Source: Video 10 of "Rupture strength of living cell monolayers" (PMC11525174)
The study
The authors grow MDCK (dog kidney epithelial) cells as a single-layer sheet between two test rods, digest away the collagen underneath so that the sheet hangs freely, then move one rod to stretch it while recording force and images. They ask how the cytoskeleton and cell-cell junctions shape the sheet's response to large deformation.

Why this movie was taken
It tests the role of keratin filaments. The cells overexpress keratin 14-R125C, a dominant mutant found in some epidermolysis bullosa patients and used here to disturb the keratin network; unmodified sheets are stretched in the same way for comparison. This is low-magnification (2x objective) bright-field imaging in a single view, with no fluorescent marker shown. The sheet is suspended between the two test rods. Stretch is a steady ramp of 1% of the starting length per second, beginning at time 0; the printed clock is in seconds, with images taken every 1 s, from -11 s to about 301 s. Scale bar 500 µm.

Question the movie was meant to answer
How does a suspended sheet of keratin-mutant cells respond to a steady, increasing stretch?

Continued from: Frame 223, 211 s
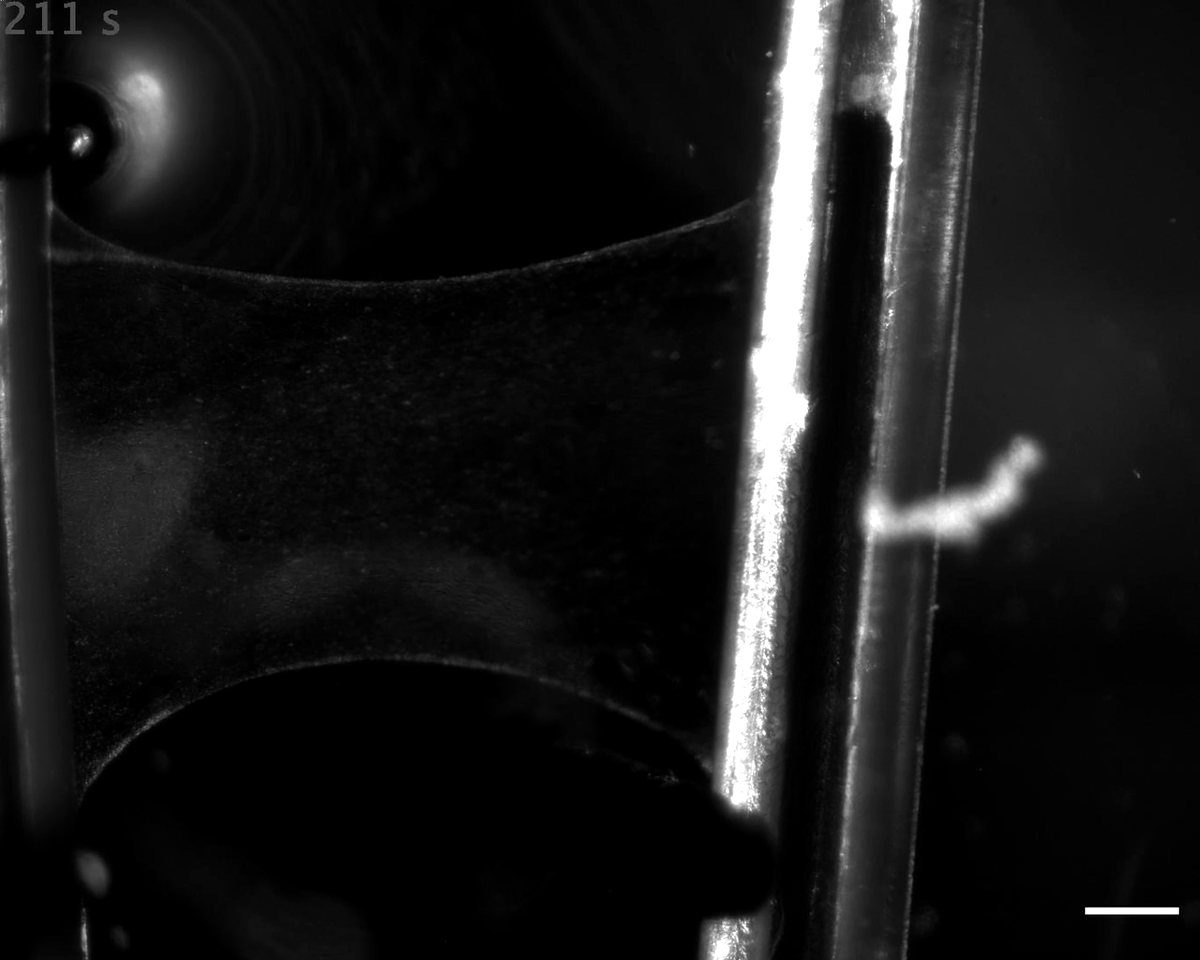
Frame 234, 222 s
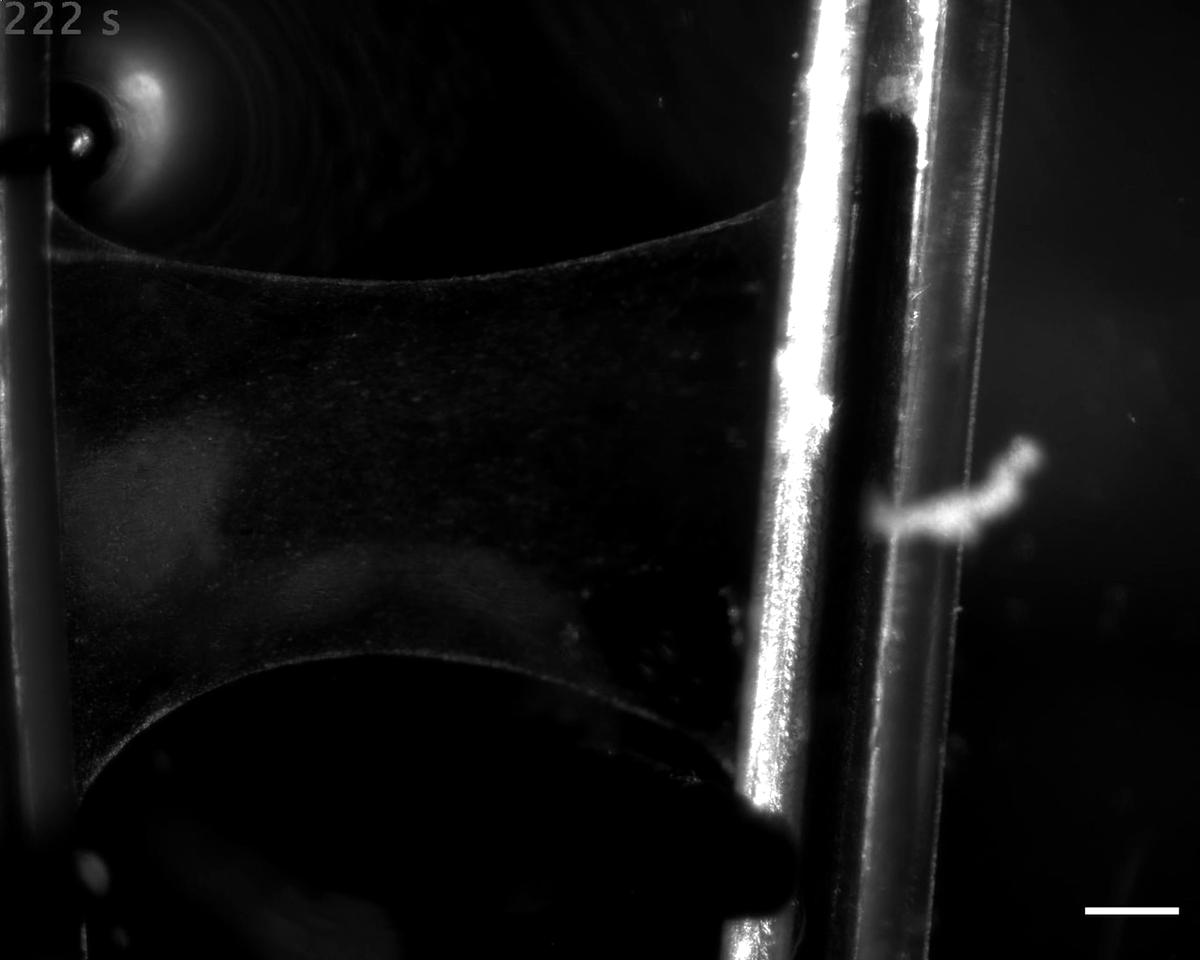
The mutant sheet now appears to be failing. After about 216 s, at a little over 200% strain, bright fragments and a dark gap emerge between the lower free margin and the moving rod, and by 222 s ragged, strongly scattering borders flank the gap. The likely event is loss of cell-cell contact: tension pulls the freed cells back, and they bunch up and scatter more. Without a junction marker, breakage at junctions cannot be separated from tearing through cells.

The failure starts inside the sheet near its anchorage, within the band beside the moving rod that had already been stretched to about four times its length, while the lower margin stays continuous and the tissue above still spans from rod to rod as length reaches about 3.85 mm. Load shed by the broken cells probably shifts onto those at the gap's edge, favouring spread. Loss of keratin-desmosome support could promote this, but a local defect or stress near the rod could too; the control is needed to decide. The faint specks already present here at 211 s are not early damage: they drift unchanged through the open gap at the rod's speed, so they lie outside the sheet.

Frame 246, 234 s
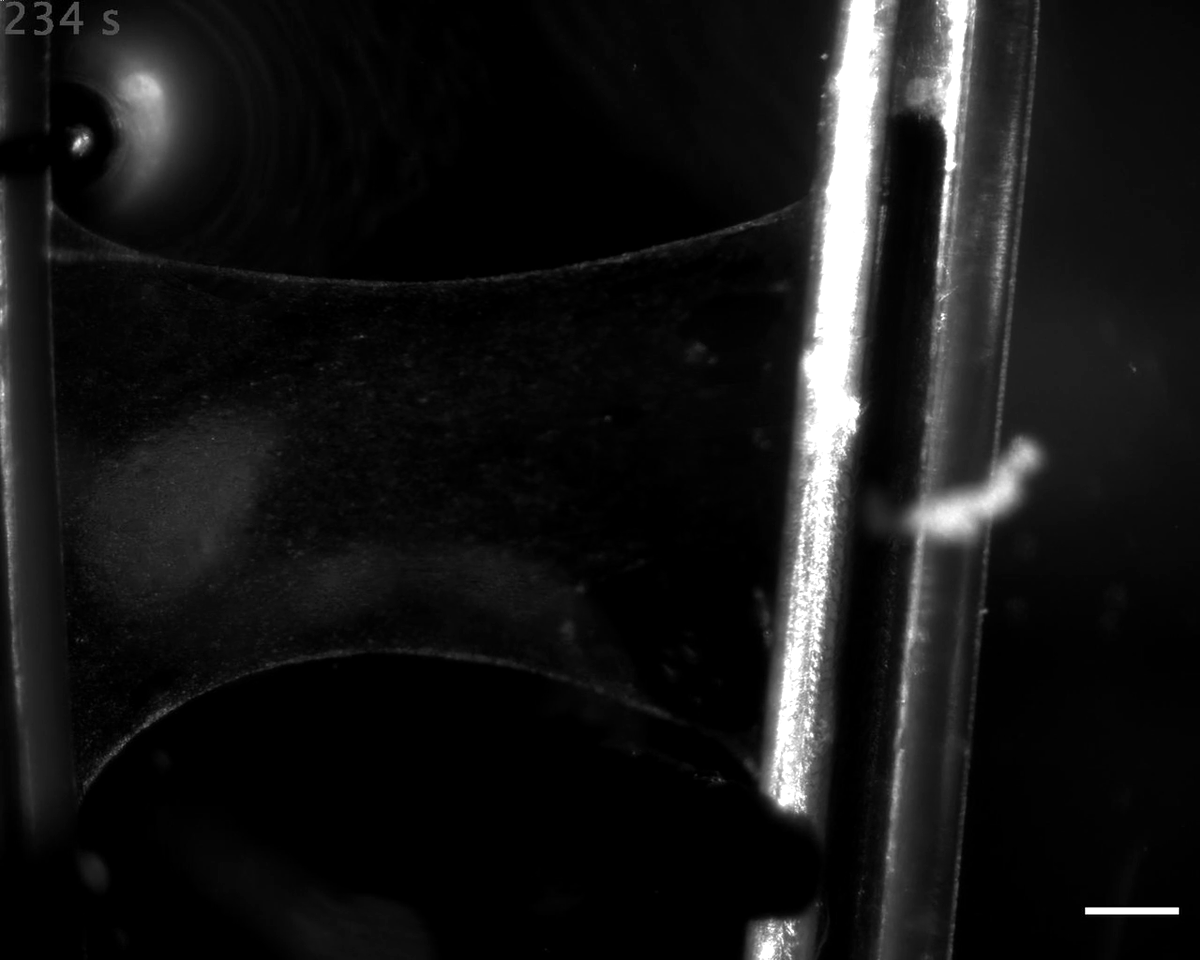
The damaged sheet is now being stretched unevenly. Near the lower margin, the torn cells on the side facing the fixed rod barely move, while those on the opposite border travel with the moving rod. The dark gap between them widens from about 0.75 to 0.95 mm, taking up all of the rod's advance at that level. The cells behind the gap are thus probably partly unloaded, as expected once their load path to the rod is broken.

The break widens steadily with the ramp but does not visibly run up across the sheet. Both free margins stay arched and continuous, and the upper tissue still spans the rods at about 4.0 mm, roughly 220% strain. Remaining junctions, actomyosin and residual keratin there probably carry the shed load.

At 233 s a second, separate failure probably begins in this upper tissue. Within one second a cluster of cells near the moving rod scatters strongly, and the dim area between it and the rod grows into a smooth, rounded patch without cell texture. The cluster fits cells bunching up as they retract from a small new hole, which lies in the same highly stretched band as the first gap.

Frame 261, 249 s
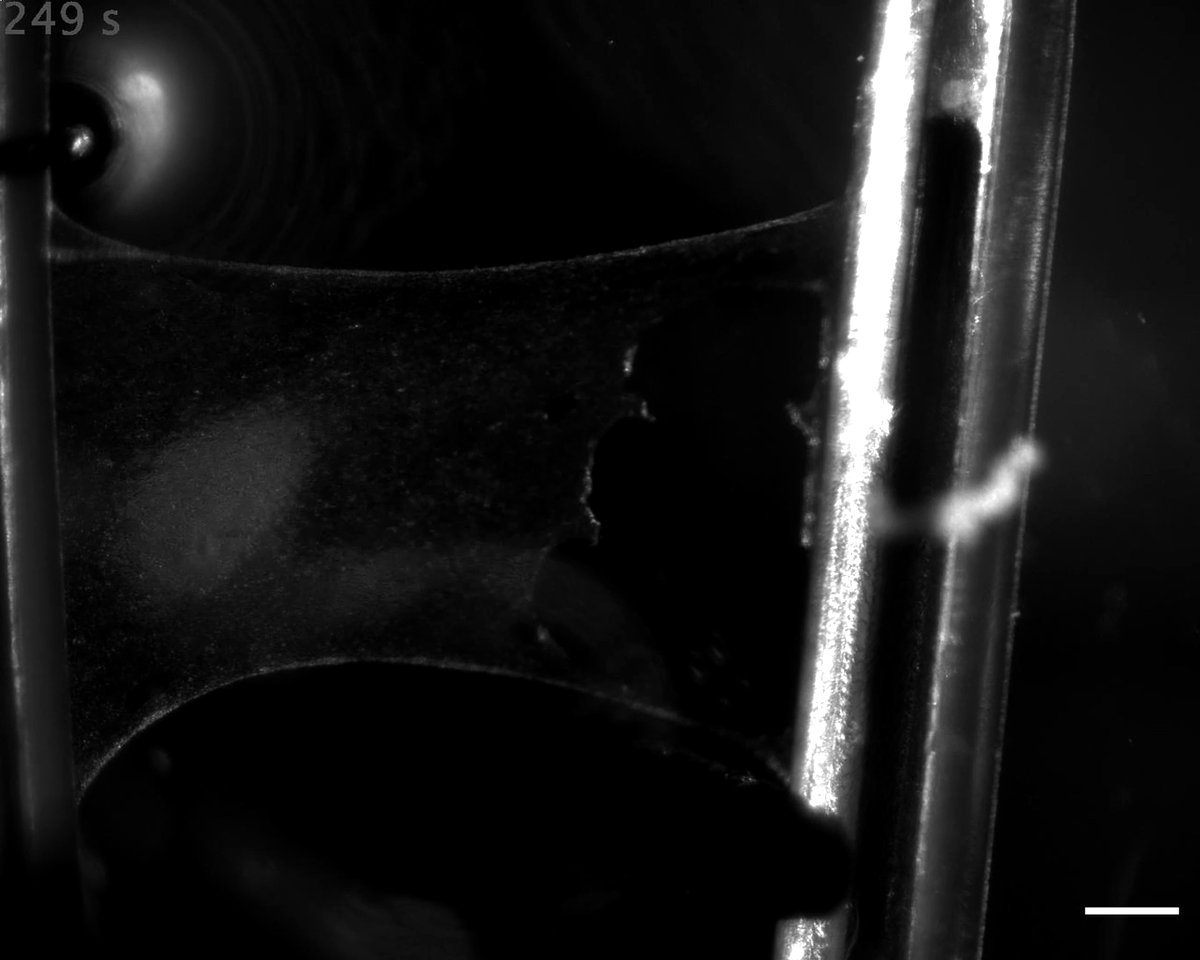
The mutant sheet now fails rapidly across much of its span. The opening beside the cluster noted at 234 s first grows only slowly, and at about 240-241 s another rounded hole with bright cells at its border appears beside the moving rod, between it and the older gap. Between 245 and 246 s both suddenly expand, and the middle one joins the older gap. By 247 s only a thin strand separates them, and at 248 s it breaks, leaving opposing stubs and one ragged hole 1.0-1.25 mm wide. The cluster becomes part of its border, supporting a second break there.

Cells at that border recoil about 0.35 mm toward the fixed rod against the rod's advance, releasing stored tension; cell fragments remain on the moving rod, so failure lies largely within the tissue, not at the rod surface. Load shed by broken cells probably overloaded their neighbours, linking separate breaks.

Both free margins stay continuous and shift outward by roughly 50 µm, as expected when the sheet's inward pull drops and they carry more load at about 235% strain. Weakened keratin-desmosome support could favour this spread, but the control must decide.

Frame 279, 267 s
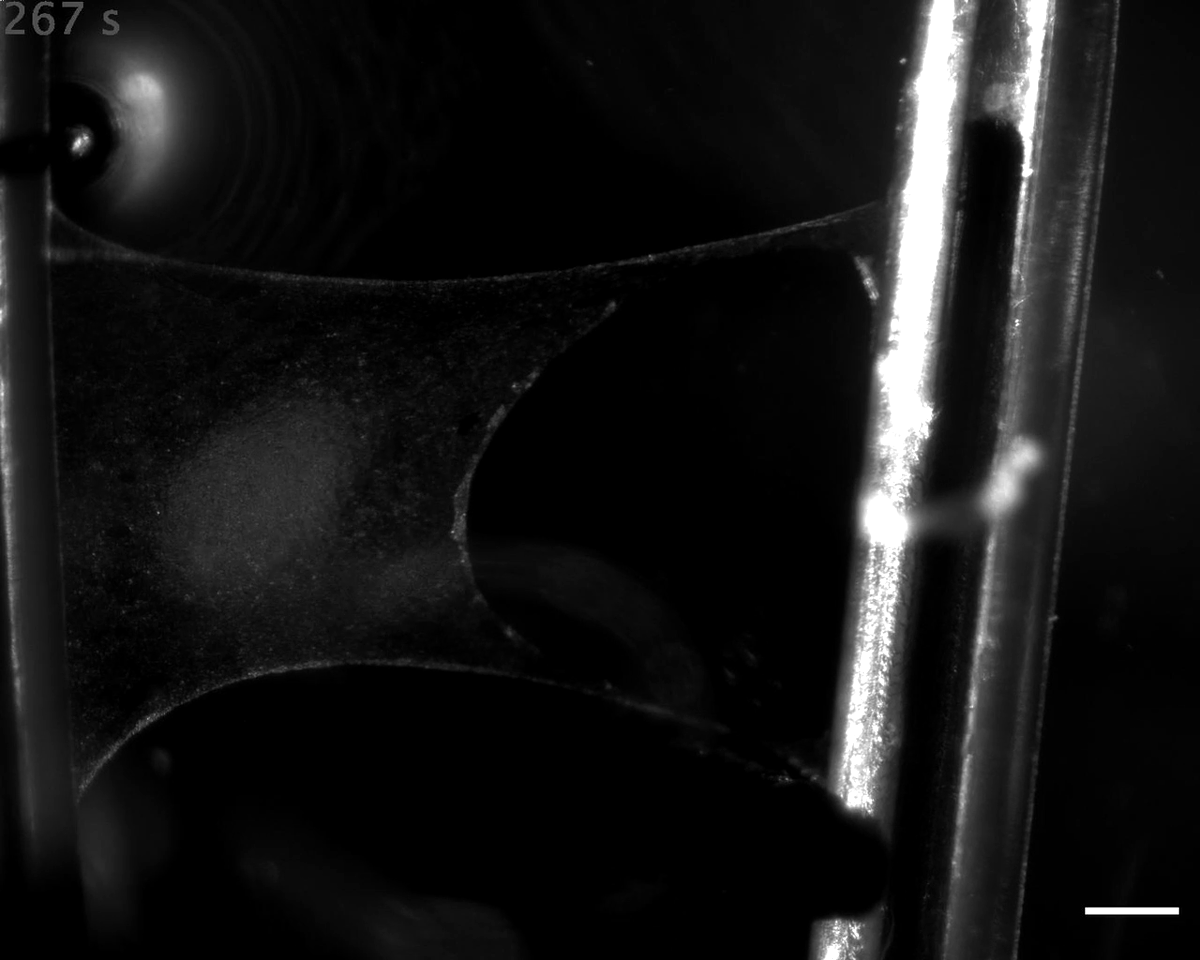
The torn mutant sheet is retracting as its stored tension relaxes. By 252 s, its ragged border has jumped about 0.35 mm toward the fixed rod and smoothed into an arc; it then creeps a further 0.35 mm, ever more slowly. This fast-then-slow recoil suggests elastic release followed by viscous relaxation of the cortex, although load still held by the margins could also slow it. Smoothing within seconds is too fast for a healing actomyosin cable to assemble; pulling by neighbouring cells is likelier.

The hole now spans about 2.1 mm, with retraction contributing more than the rod's advance. Only thin strips along the two free margins appear to bridge the rods at about 250% strain, carrying what load remains. The upper margin drifts inward by roughly 50 µm, reversing its earlier outward shift.

The retracted remnant is still about 2.2 mm long, exceeding the whole starting sheet. Part of it is tissue that emerged from beside the fixed rod during the ramp, a few tenths of a millimetre in all; tethering by the margins, incomplete recovery or lasting cytoskeletal remodelling could explain the rest. Disturbed keratin's contribution still needs the control.

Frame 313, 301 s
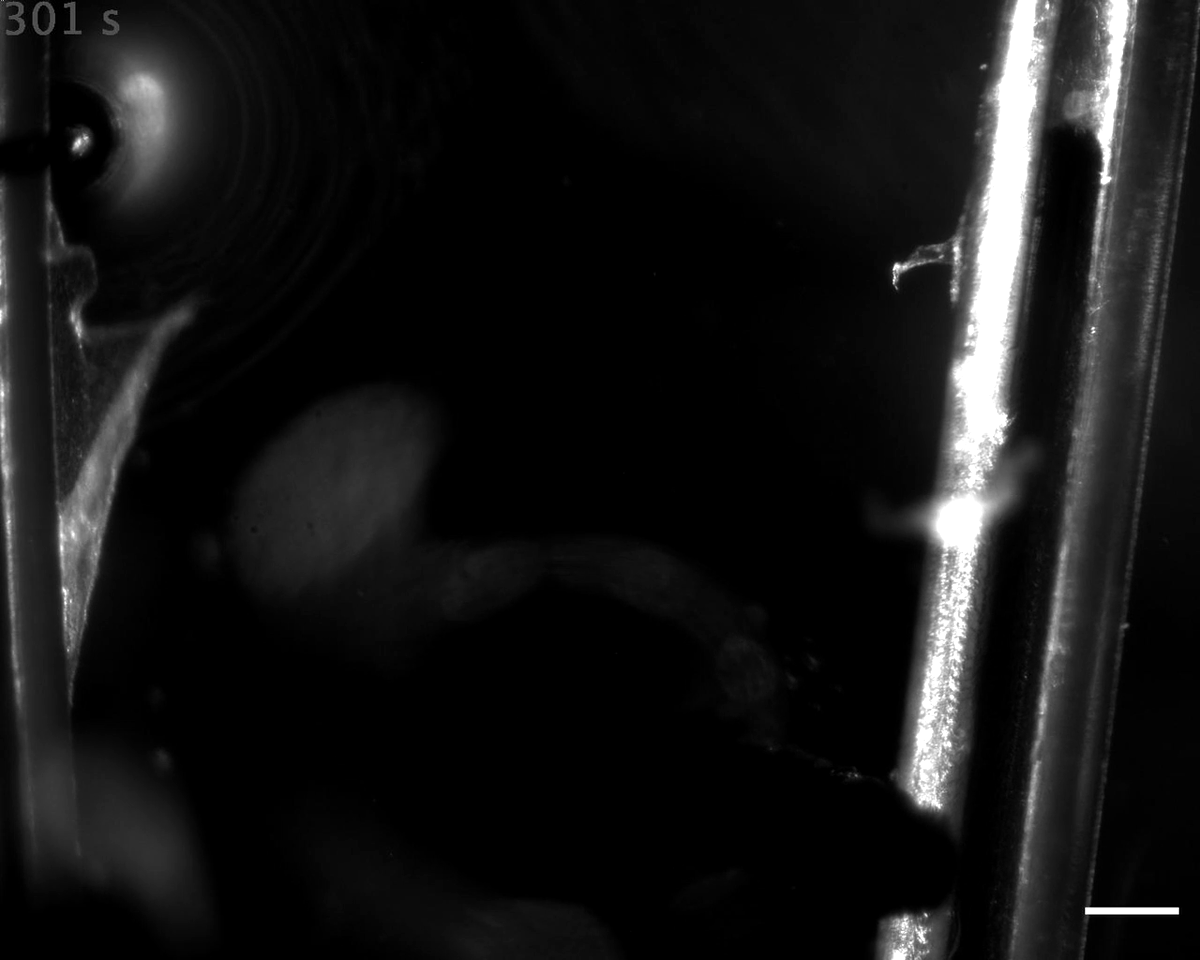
The mutant sheet's last load-bearing strips have now failed, ending its bridge between the rods. The lower margin snaps between 269 and 270 s near the moving rod, and its torn tissue folds back onto the sheet. The remnant becomes a triangle pulling on the upper strip alone, which thins and snaps between 287 and 288 s, at roughly 270-275% strain. Its stub on the moving rod shortens from about 1.1 to 0.33 mm by 301 s. The piece on the fixed rod shrinks to about 0.8 mm at its tip, with bright, folded edges.

This piece is now shorter than the starting sheet, so margin tethering probably explains most of the length retained at 267 s. Elastic recoil likely begins the collapse; myosin-driven contraction and curling, known in suspended MDCK sheets, could continue it. Cells still hold both rods, so final failure lies within the tissue.

The patch discussed at 191 s persists without tissue, confirming that it was background. Disturbed keratin permits about 200% strain before visible tearing, but its contribution to rupture needs the control.

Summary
MDCK cells in a suspended sheet pass load from rod to rod through cadherin junctions tied to actomyosin and desmosomes tied to keratin. The unstretched sheet (-11 s) is intact, with inward-bowed margins that suggest resting tension. From 0 to about 211 s the rods separate from about 1.24 to 3.7 mm, roughly tripling the span without a definite tear. Stretch is uneven: central cells lengthen about 2.5 times, the band beside the moving rod nearly four times, and a few tenths of a millimetre of tissue emerge at the fixed rod. The waist narrows only from about 2.1 to 2.0 mm, so central cells at constant volume probably thin to about 40% of their original height.

From about 216 s the tissue breaks inside the sheet, in that overstretched band. The gap widens with the ramp; a second opening probably starts at 233 s and a further hole at 240-241 s. At 245-248 s they expand and merge, and the torn border recoils. The free margins last longest: the lower one breaks at 269-270 s, the upper at 287-288 s. By 301 s, shrunken remnants cling to both rods, so failure lies largely within the tissue.

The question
The keratin-mutant sheet stretches cohesively to about 200% strain, then fails by local tears that link up, with complete separation at roughly 270-275%. The movie answers this clearly for one sheet's visible response: 139 and 171 s show cohesion, 222 s the first gap, 249 s the spread of tearing, and 301 s complete rupture.

It answers keratin's role only partly. In companion movies of the study with the same ramp, an unmodified sheet first cracks at about 310-320 s and a control-shRNA sheet shows its first hole at about 367 s, tearing open at 379-380 s; a desmoplakin-knockdown sheet shows margin damage from about 170-180 s. Earlier failure here thus fits weakened keratin-desmosome support, but these are single sheets of different shapes. Lost stiffening cannot be seen without force, nor can breakage at junctions be separated from tearing through cells. In keratinocytes, K14-R125C breaks filaments into aggregates (PMC10443796), yet networks carrying the related R125P mutation tolerated large strain (PMC3283645).

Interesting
First, the free margins outlast the interior. A multicellular actin cable or thicker edge might reinforce them. The control-shRNA sheet also tears inside, near the moving rod, while its margins hold, so this mode is not specific to the mutant; the unmodified sheet instead cracks at a margin. The observation is firm, the cause uncertain. Imaging F-actin and myosin and cutting the margin by laser would test it.

Second, all the holes open in the most stretched band, beside the moving rod, although the first lies on the side the rod's tilt extends less. Local weakness or anchorage stress may therefore matter more than average strain. I am fairly confident about the location, but not the cause. Repeats with tracked cells and keratin, desmosome and cadherin markers could map precursors.

Third, torn tissue recoils fast and then slowly, and the final remnant is shorter than the original sheet. This suggests elastic release followed by viscous relaxation or myosin contraction and curling; folding may exaggerate shortening. I am confident about the kinetics, less so about mechanism. Blebbistatin, faster imaging and three-dimensional imaging would test it.

